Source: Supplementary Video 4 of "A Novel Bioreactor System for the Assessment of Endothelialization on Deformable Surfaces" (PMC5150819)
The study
The authors build a bioreactor that exposes human endothelial cells on an elastic PDMS membrane to fluid flow (wall shear stress) and cyclic stretch (wall deformation) together, and test how the cell layer responds.

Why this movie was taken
It is live imaging of a confluent layer of primary human umbilical vein endothelial cells (HUVECs) on the gelatin-coated, 5 mm wide membrane, at 0.6 l/min flow with 8% stretch at about 1 Hz. Supplementary Video 3 shows 0.4 l/min. The site is about 2 mm from the membrane's inlet edge, where computed shear stress is highest. Single greyscale panel, apparently transmitted light, no fluorescent marker described. Side labels: right, "Bioreactor Inlet edge"; left, "2.5 mm from inlet edge". The white arrow presumably marks flow direction (right to left). The membrane bulges cyclically, so parts may be out of focus. The printed clock (h:min:s) runs from 0 to about 17 h 55 min; frame interval not stated. Scale bar 500 µm.

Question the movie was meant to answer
How do the cells and their coverage of the membrane behave over time under this combination of flow and stretch, and does this differ across the field?

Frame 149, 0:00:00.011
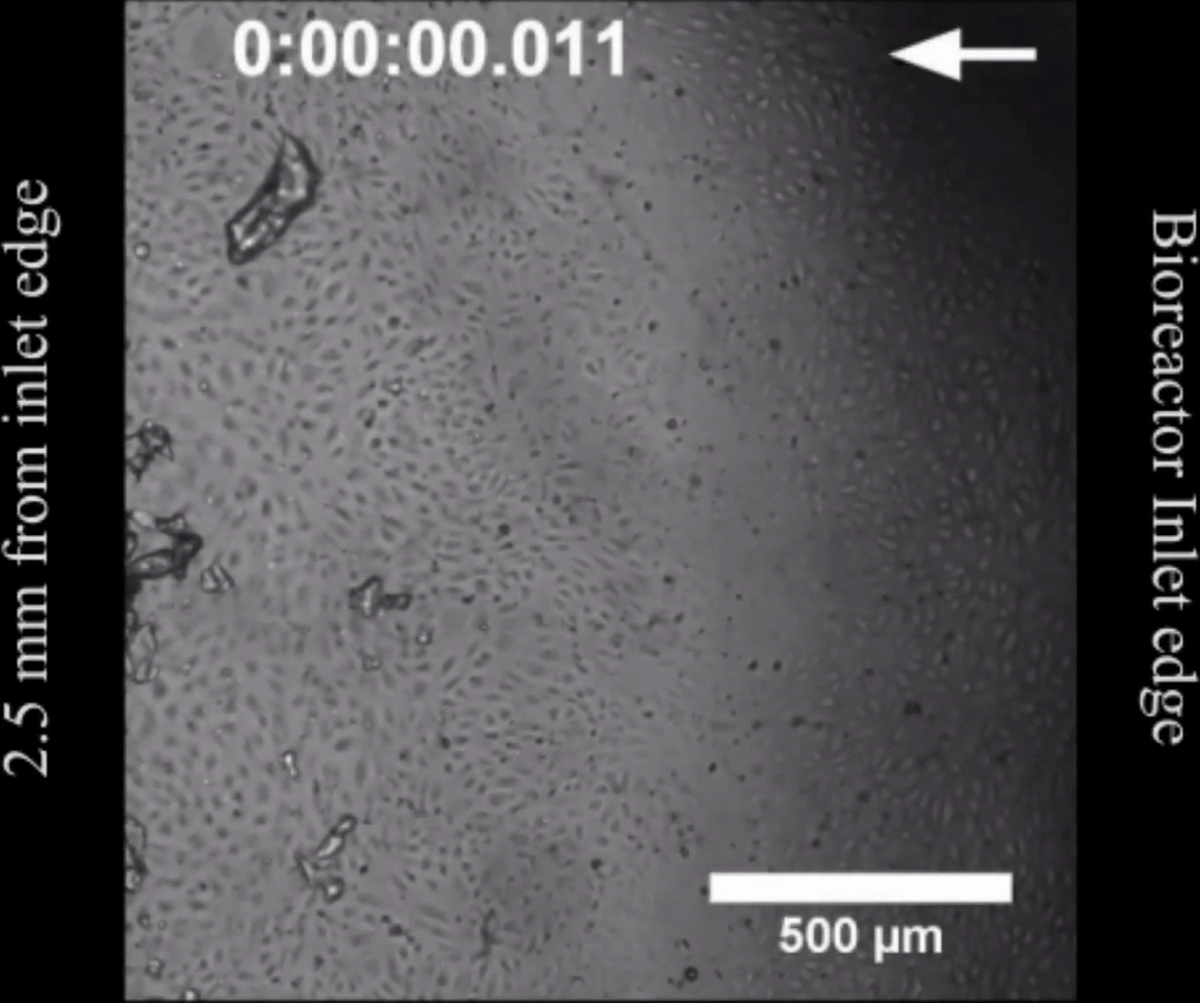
The HUVECs form a one-cell-thick endothelium on stretchable, gelatin-coated PDMS, holding on to the gelatin through integrin-based focal adhesions and to each other through VE-cadherin junctions linked to actin. In other work, endothelial cells sense flow at their surface and junctions (PECAM-1, VE-cadherin and VEGFR2 among the sensors) and sense stretch through their adhesions and stress fibres. They typically elongate along moderate flow and turn across cyclic strain. If the load outpaces this remodelling, junctions or adhesions can fail and the layer loses cover. Here 0.6 l/min flow and 8% stretch at about 1 Hz act together, with shear expected to peak about 2 mm from the inlet, so the test is whether the cells adapt, migrate or detach, and where.

At the start the layer looks continuous: closely spaced, short oval cell profiles cover the membrane with no obvious bare patch. Neighbours share an orientation in small patches, but no single axis spans the field, as expected of a layer not yet organised by flow or stretch. Cells toward the inlet appear light rather than dark, most likely because the bulging membrane changes focus there, so this is not evidence of a different cell state. The large angular bodies downstream are far bigger than cells and probably crystals or debris.

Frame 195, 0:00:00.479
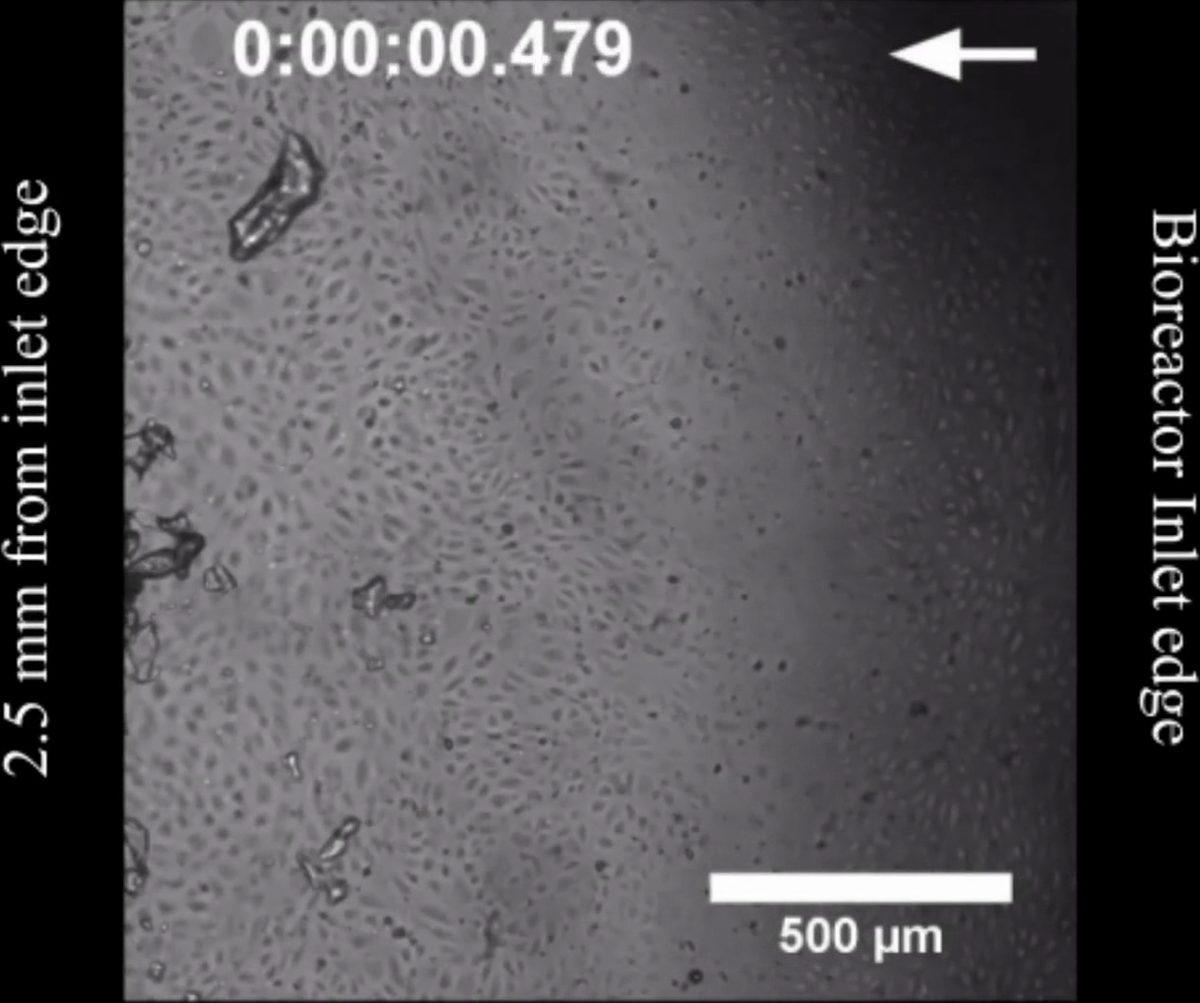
The endothelium is being carried passively by its substrate. Cells and debris together shift a few micrometres, mostly toward the inlet, while neighbours keep their places. HUVECs usually crawl at tens of micrometres per hour, so migration cannot explain such a move in half a second. The cells are still attached and riding on the PDMS, with no new gap or lost cell to suggest that adhesions or junctions are failing.

The displacement is also small for the stated load. A full 8% stretch along this roughly 1.6 mm field would lengthen it by more than 100 µm, so these frames capture little of that deformation. Stretch may still be low at this point in the cycle, or not yet at full amplitude; the movie cannot separate these.

Cell shape and patchy orientation are unchanged, as expected: mechanosensory signalling can start within seconds, but actin and adhesion remodelling takes minutes to hours. This is still effectively the baseline.

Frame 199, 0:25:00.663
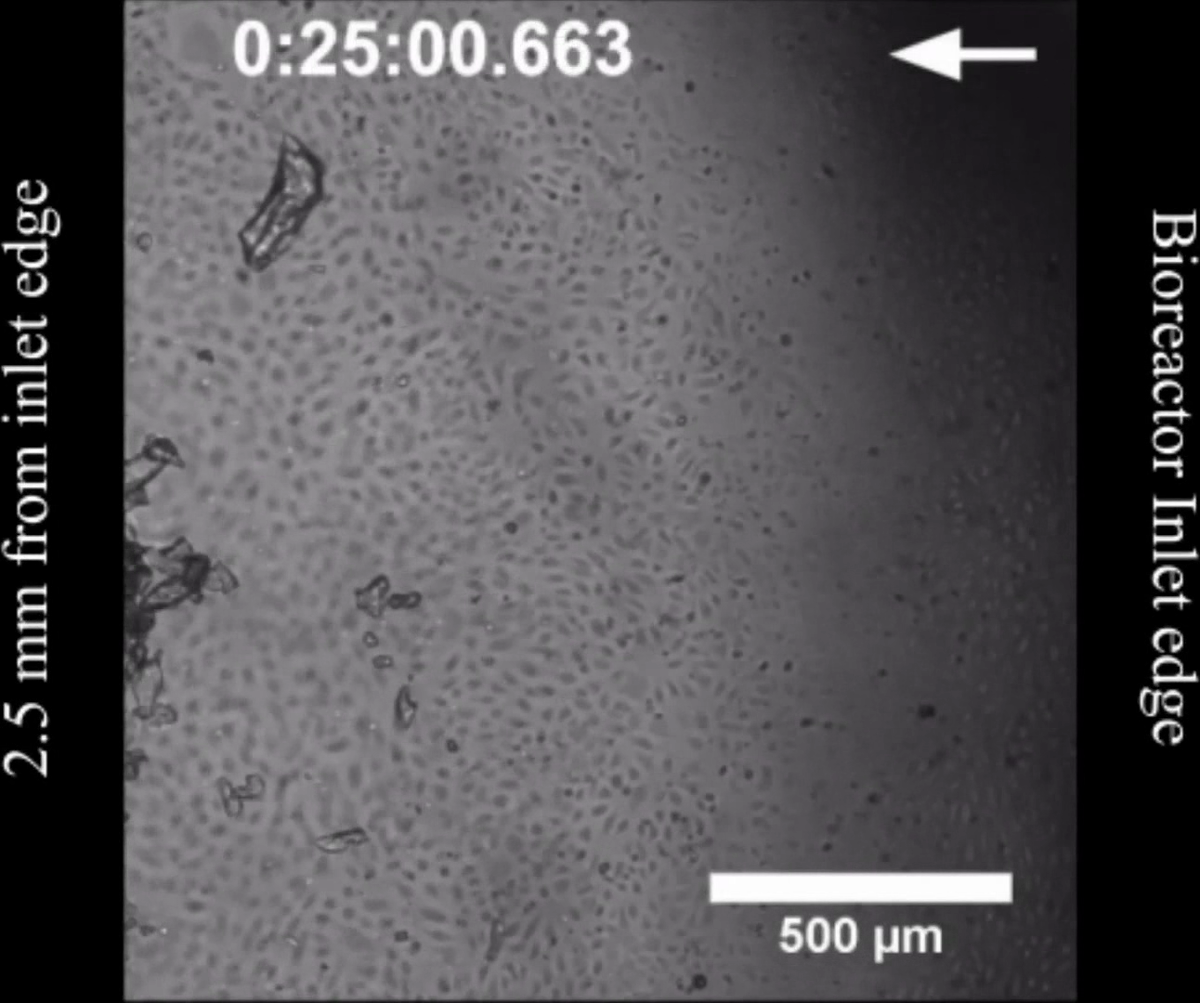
The endothelium has held its cover through the first 25 minutes, so neither adhesion to the gelatin nor cell-cell junctions have failed at a scale visible here. The cells remain closely spaced, with no bare patch or retracting edge even downstream, where several of the angular bodies have shifted, turned or been replaced. Those bodies rearrange without taking cells with them, which supports loose debris lying on the layer, probably moved by the flow; the body that stays put must be lodged or stuck.

The HUVECs show no shared axis along or across the flow. Downstream cells look rounder and fainter, but they are also blurred, so a focus change on the bulging membrane explains this at least as well as rounding. In other work, calcium, nitric oxide and Rho-family signalling respond within seconds to minutes, whereas alignment of a confluent layer usually takes many hours. These cells are probably already signalling, but visible remodelling has not clearly begun.

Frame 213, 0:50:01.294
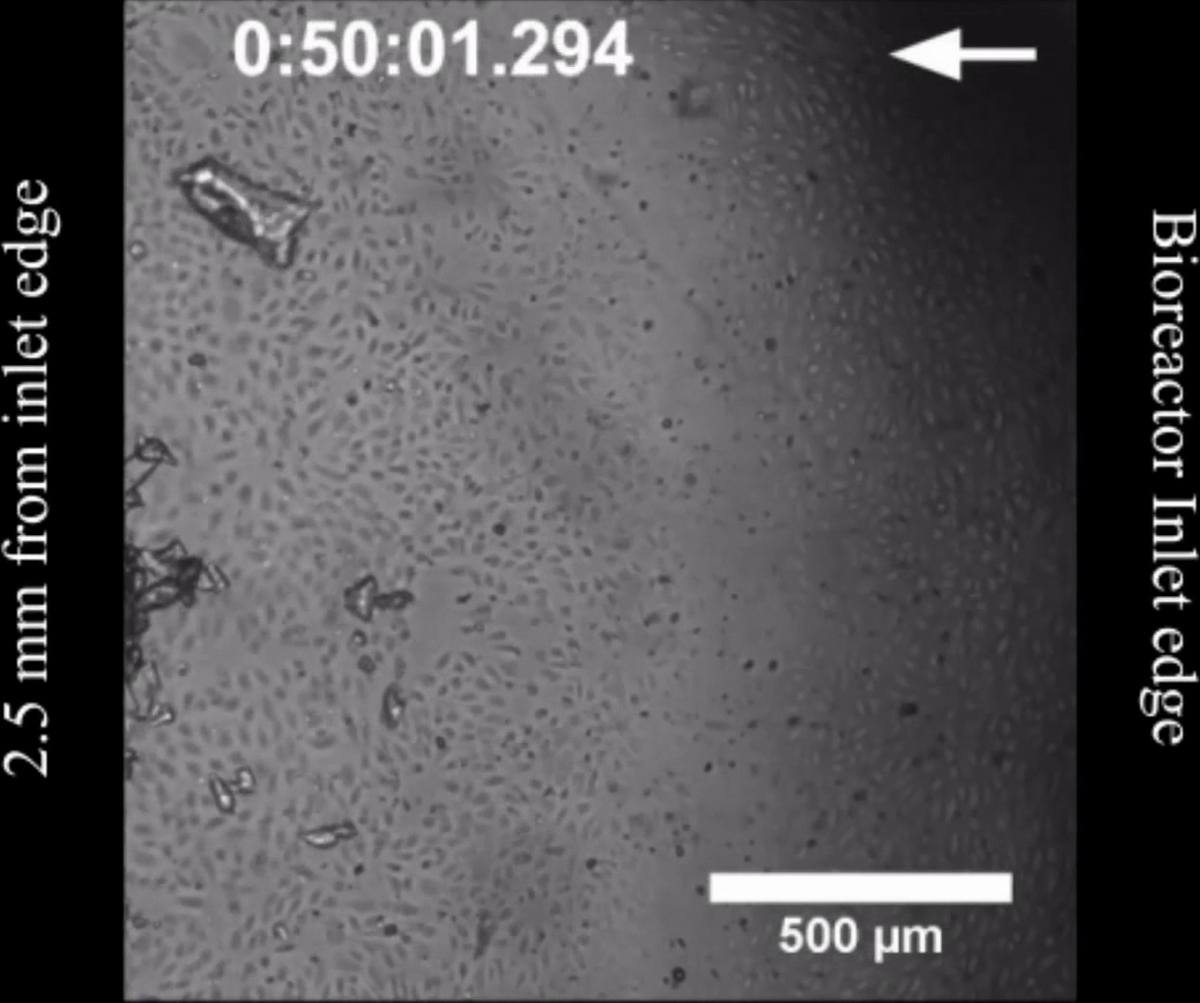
The endothelium opens its first clear gap by 50 minutes. Beside the small bodies in the middle of the field, a patch about 100 µm across has lost its cell profiles; at the start the same spot held only a pale patch about a third as wide. The gap looks the same at each membrane position of this burst, so focus does not explain it. By the scale bar it lies close to the 2 mm site of highest computed shear. Junctions there have probably let go, with cells detaching or retreating unseen; thin cytoplasm could still span it, and the neighbouring debris may have helped by scraping or disturbing flow. Elsewhere the layer still holds. The largest loose body has swung to a new angle, and the ground it uncovered still carries cells.

Downstream cells again appear as crisp, short ovals, which confirms that their earlier rounder look came from focus. The sharpening began within half a second, as the membrane moved, far too fast for cells to rebuild their shape.

The HUVECs still point in mixed directions in local patches across most of the field. Toward the inlet a weak bias across the flow may be emerging, but cell shape there has barely changed.

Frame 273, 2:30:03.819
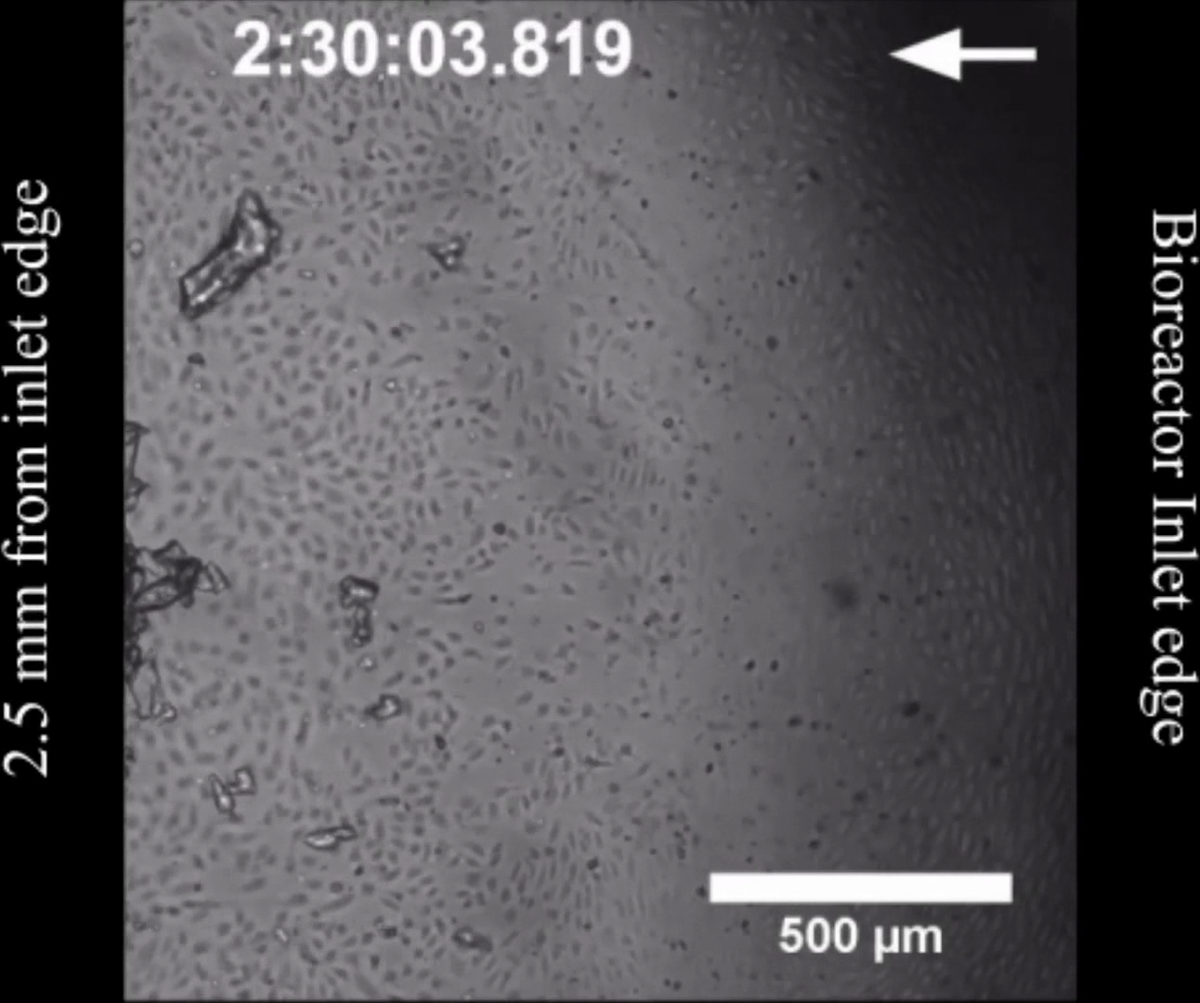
The endothelium is losing cells in the middle of the field while its inlet side organises. The first gap has joined others into irregular clearings running past the small bodies and up to a newly arrived triangular body, with scattered cells, several lying along the flow, left inside. Mid-field cell profiles fall by about a third between 50 min and 2 h 30 min at every membrane position, so focus cannot account for it. Junctions there have probably yielded, and cells have then detached or crawled off unseen; some could have flattened. The clearings fall where shear is computed to be highest.

Toward the inlet, HUVECs turn steeply across the flow. A shared axis is plain by 1 h 15 min and strong by 2 h 30 min, about 10° off perpendicular to the flow, and the cells become more slender. Perpendicular order could reflect stress fibres turning away from the stretch axis. It could also be a flow response: confluent endothelial cells at 8 Pa align across the flow, faster than they align along it at 1.4 Pa (PMC9165505). Most downstream cells remain short ovals of mixed direction.

The largest body swung again late in the interval, and cells persist where it had lain.

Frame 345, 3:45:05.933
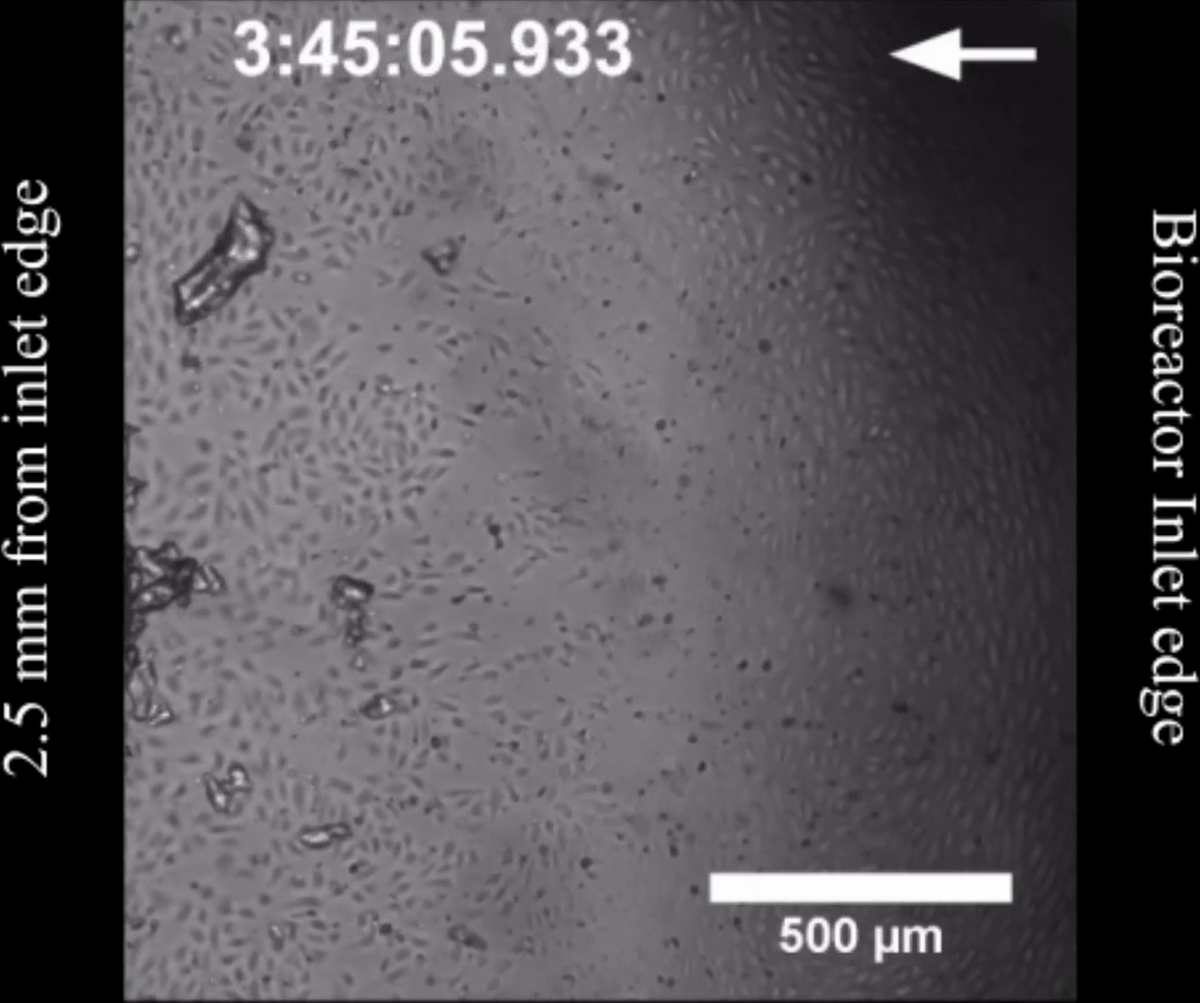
The endothelium is losing its even cover in the middle and downstream part of the field. The clearings already open at 2 h 30 min have widened and joined, leaving an island of close-packed HUVECs with a fairly distinct margin on its inlet side. The clearings grew over tens of minutes and persist as the membrane moves, so focus does not explain them. Junctions are probably yielding as actomyosin tension and external load pull cells apart; in other endothelial layers, traction peaks 2 to 6 h after flow starts (PMC9165505), which spans this period. Cells may be withdrawing into the island, or some may have detached unseen; thin cytoplasm could still span the clearings.

Cells left in and beside the clearings are more slender, many lying along the flow, as expected if lost neighbour contact frees them to spread and crawl.

Toward the inlet, the layer stays dense, with slender cells steeply across the flow. In the companion flow model the band of highest shear covers roughly the region of these clearings, and shear falls off toward the inlet, where cover is kept. High shear is therefore a likely contributor, together with stretch.

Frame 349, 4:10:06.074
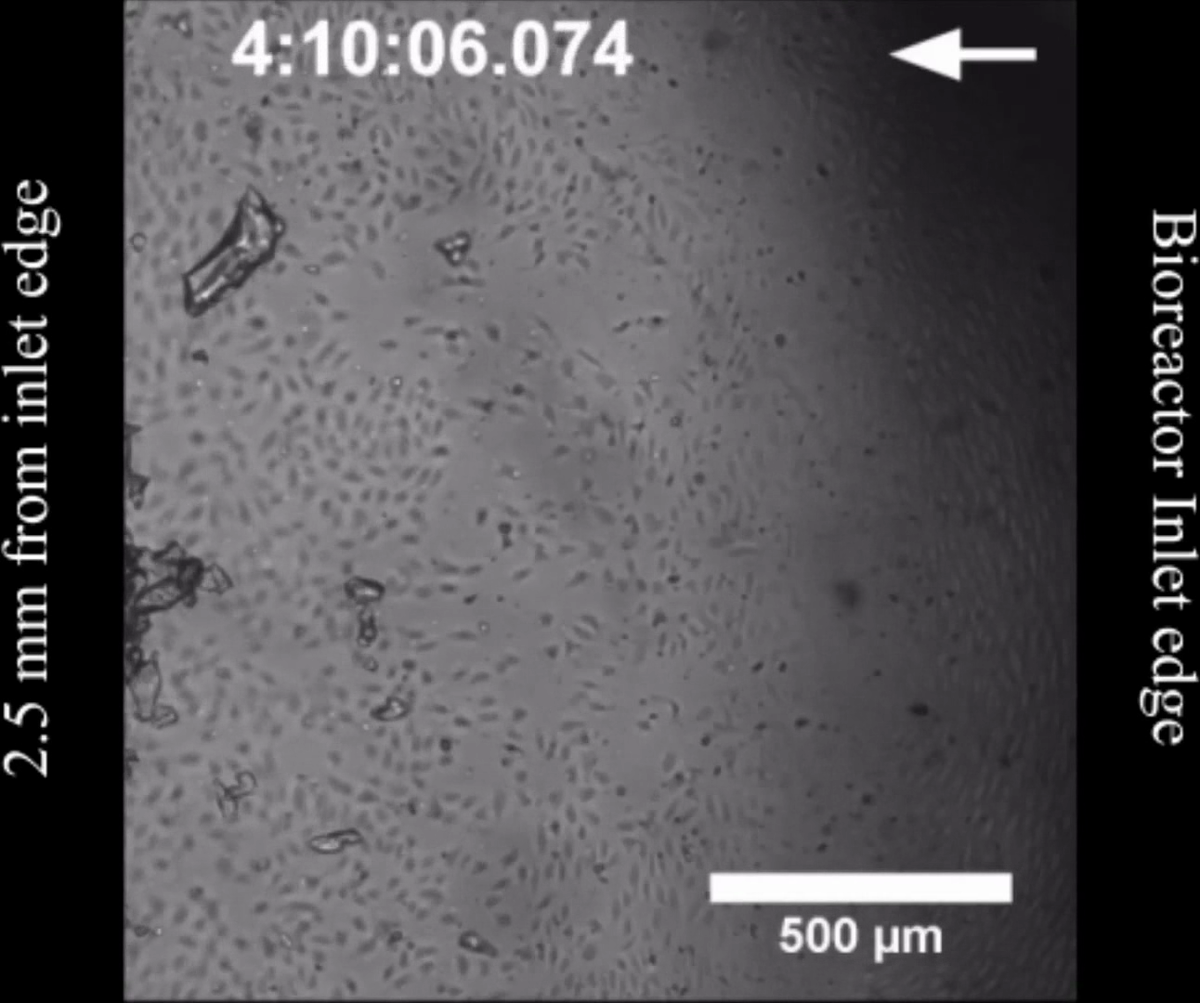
The clearings beside the island persist, so cohesion has not recovered over these 25 minutes, and the layer looks thinner still. The island keeps its inlet-side margin, but the slender cells just beyond it and along the flow below it have become sparser. They may have detached, crawled away or flattened; no cell is caught lifting off. The island neither collapses nor spreads into the open ground, perhaps because its surviving junctions balance cell traction while continued load hinders resealing.

Nearer the inlet, HUVECs now appear as fairly close dark ovals where the ground had looked faint. This changed with focus, so the clearings are patches with cells on their inlet side too, although that band is already more open than it was at 25 minutes.

Rounder downstream cells are again blurred, so this does not show rounding. Island and debris shifted together by about 20 µm, probably passive movement of the membrane. The inlet-side cells keep their order across the flow, but no alignment spans the whole field.

